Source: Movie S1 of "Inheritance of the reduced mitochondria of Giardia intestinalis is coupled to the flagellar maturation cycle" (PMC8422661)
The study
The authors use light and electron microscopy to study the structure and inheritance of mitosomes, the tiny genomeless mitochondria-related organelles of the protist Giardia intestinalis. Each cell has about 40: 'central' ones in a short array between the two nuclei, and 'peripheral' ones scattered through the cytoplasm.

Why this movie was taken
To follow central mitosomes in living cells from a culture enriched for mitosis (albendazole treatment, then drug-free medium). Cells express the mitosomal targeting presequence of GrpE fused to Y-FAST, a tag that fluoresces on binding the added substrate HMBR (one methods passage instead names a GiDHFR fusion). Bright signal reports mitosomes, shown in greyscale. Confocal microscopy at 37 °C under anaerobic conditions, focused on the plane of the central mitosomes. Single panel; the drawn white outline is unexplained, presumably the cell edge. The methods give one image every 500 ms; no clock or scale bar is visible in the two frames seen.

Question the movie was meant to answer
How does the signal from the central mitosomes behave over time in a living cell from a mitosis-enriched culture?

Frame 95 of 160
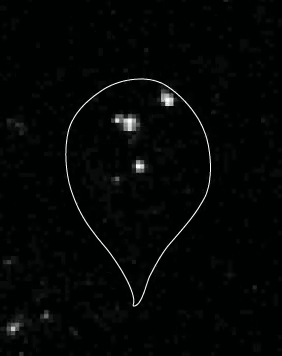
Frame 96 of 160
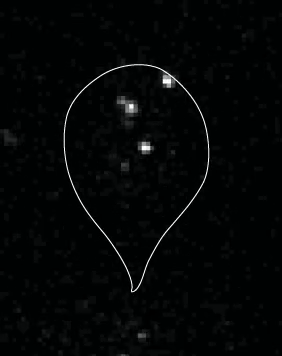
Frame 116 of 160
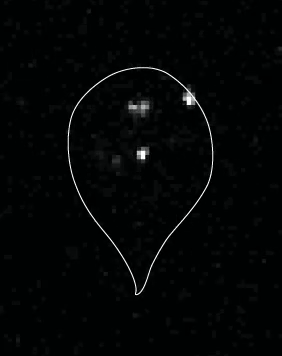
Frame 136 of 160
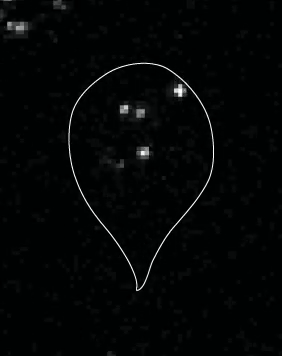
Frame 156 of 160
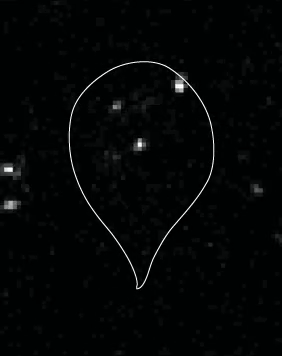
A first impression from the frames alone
The companion slides along the rear-to-marginal line while the landmarks keep their layout, which a simple roll about that line cannot produce. Seen, by eye on the contact sheets: rear, marginal and lateral mitosomes keep nearly the same distances and the same wide angle from frame 10 to 160. The companion's position projected onto the rear-to-marginal line falls from roughly 90% of the midline spacing at 91 to about 30-50% at 155-160, while its distance off that line changes little. Inference: the three landmarks lie almost in a row, so a roll about that row would hide itself in their distances. Such a roll would change only the off-line distance, yet the companion mainly changes the along-line one. That favours real local movement. A compound tilt with large depth differences could still imitate it.

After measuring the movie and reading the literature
Separating mitosome spot truly moves, not cell tilt
In the one living Giardia cell filmed, as a cluster of tiny mitochondria-like organelles splits, one part travels about 1.5 micrometres sideways and backwards while four other labelled spots keep a layout that a slightly tilting rigid cell can explain; no depth images or cell-skeleton marker were recorded to show why it moves.

What cannot be tested comes first: the movie is one cell, in one plane, with no marker for flagella, nuclei or mitotic stage. Movement can be measured; its cause cannot.

When Giardia enters mitosis, the mitosomes lying between its nuclei separate into two sets. This movie shows the start of such a split. The question was whether the departing spot really moves through the cell or whether the cell merely tilts.

Tracking confirms the first reader's description in 1 of 1 cell. The rear, marginal and lateral spots keep nearly the same spacing. Between frames 91 and 160 the companion falls from 86% to 42% of the rear-to-front spacing along the rear-to-marginal line. Its distance from that line is steady only after about frame 96; before that it rose. 'Sliding along the line' partly reflects the axis chosen: relative to the midline, the companion moves sideways, from 3 to 27 px, and rearward.

The reader left a compound tilt open. A rigid five-spot body no deeper than 1.4 um fits poorly (chi2 129); 11 of 11 simulated rigid cells fitted at 47-77, and 11 of 11 with an added slide misfitted at 142-239. Leaving out the companion restores the fit (24); leaving out any other spot does not (87-109). Before the split the same five-spot model fits well (26).

Several measurements weaken this. A body 2.8-4.2 um deep would fit acceptably. Frames 116-160 alone are only mildly inconsistent with rigidity. The partner and rear spots dim late and the rear-to-marginal distance shrinks, so some tilt, defocus or bleaching occurs. Successive brightening of different mitosomes is not excluded.

The best explanation is real local movement. The biological reading is the paper's own and is not tested here: it reports partitioning (Fig. 1B) and shows in fixed cells that mitosomes follow the caudal axonemes as these deflect in prophase (Fig. 6). An earlier paper saw V-shaped sister arrays in fixed prophase cells; another found mitosomes immobile over 30 minutes.

What is left as new is small: a measured path, a tilt control, and a hint of one-sidedness. In two landmark frames the companion moves two to three times further than its partner; in the third, noisy frame they move about equally. The other movies opened are not live cells, so repetition is untestable. Z-stacks with a labelled axoneme would settle it.

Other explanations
Simple roll about the R-M or M-L line, under 3%: cannot change along-line position, which changes by about 20 px.

Compound rigid tilt as the main cause, about 7%. For: foci spread over roughly 3-4 um in depth would fit; R, P and L dim late. Against: leave-one-out isolates C alone, and spots stay sharp in a stated single-plane 63x/1.4 series. Section thickness was not measured. A minor tilt is likely: R-M shrinks 3 px and the four other spots need a small one to fit.

Different mitosomes brightening and dimming in turn, or a peripheral one drifting in, about 10%. For: P dims, a two-step path fits slightly better. Against: C is compact and traceable through intermediate positions. Individual organelles (about 150 nm) cannot be identified at this resolution, so this is untested rather than excluded.

Drift, stage jumps or the outline: excluded; all measures are between foci.

Bleaching or display scaling: alters brightness, not a 20 px position.

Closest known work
Nearest: PMC8422661 (source, opened). Same event in the same cell, reported as partitioning. What is left as new: a measured path, a rigid-body test, and the finding that one spot alone breaks rigidity.

PMC5377515 (passages opened): fixed cells; central mitosomes divide only in prophase, sister arrays often form a V. It mentions movies of cells in mitosis, hampered by movement of detached cells; those movies were not opened. No measured path in the passages read.

PMC5142787 (passages opened): 30-min tracking shows mitosomes immobile; the central cluster moves only in ordered segregation with basal bodies. Supports fixed landmarks; shows no split in the passages read.

PMC4931700 (not opened, abstract only): basal body identity and inheritance; background.

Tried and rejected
First R/M tracker failed on some frames, replaced by template search and Gaussian fits. First rigid simulations included non-converged fits (12 runs, chi2 66-504), so were discarded for better-posed ones with positive controls. R-L frame: M appears to move 12 px on its 25 px baseline, and there P moves about as far as C (14.5 v 16 px), which does not support one-sidedness. Stepped path: weak evidence. Figure clock could not be tied to frames. Rigid test on frames 116-160 alone: not decisive.

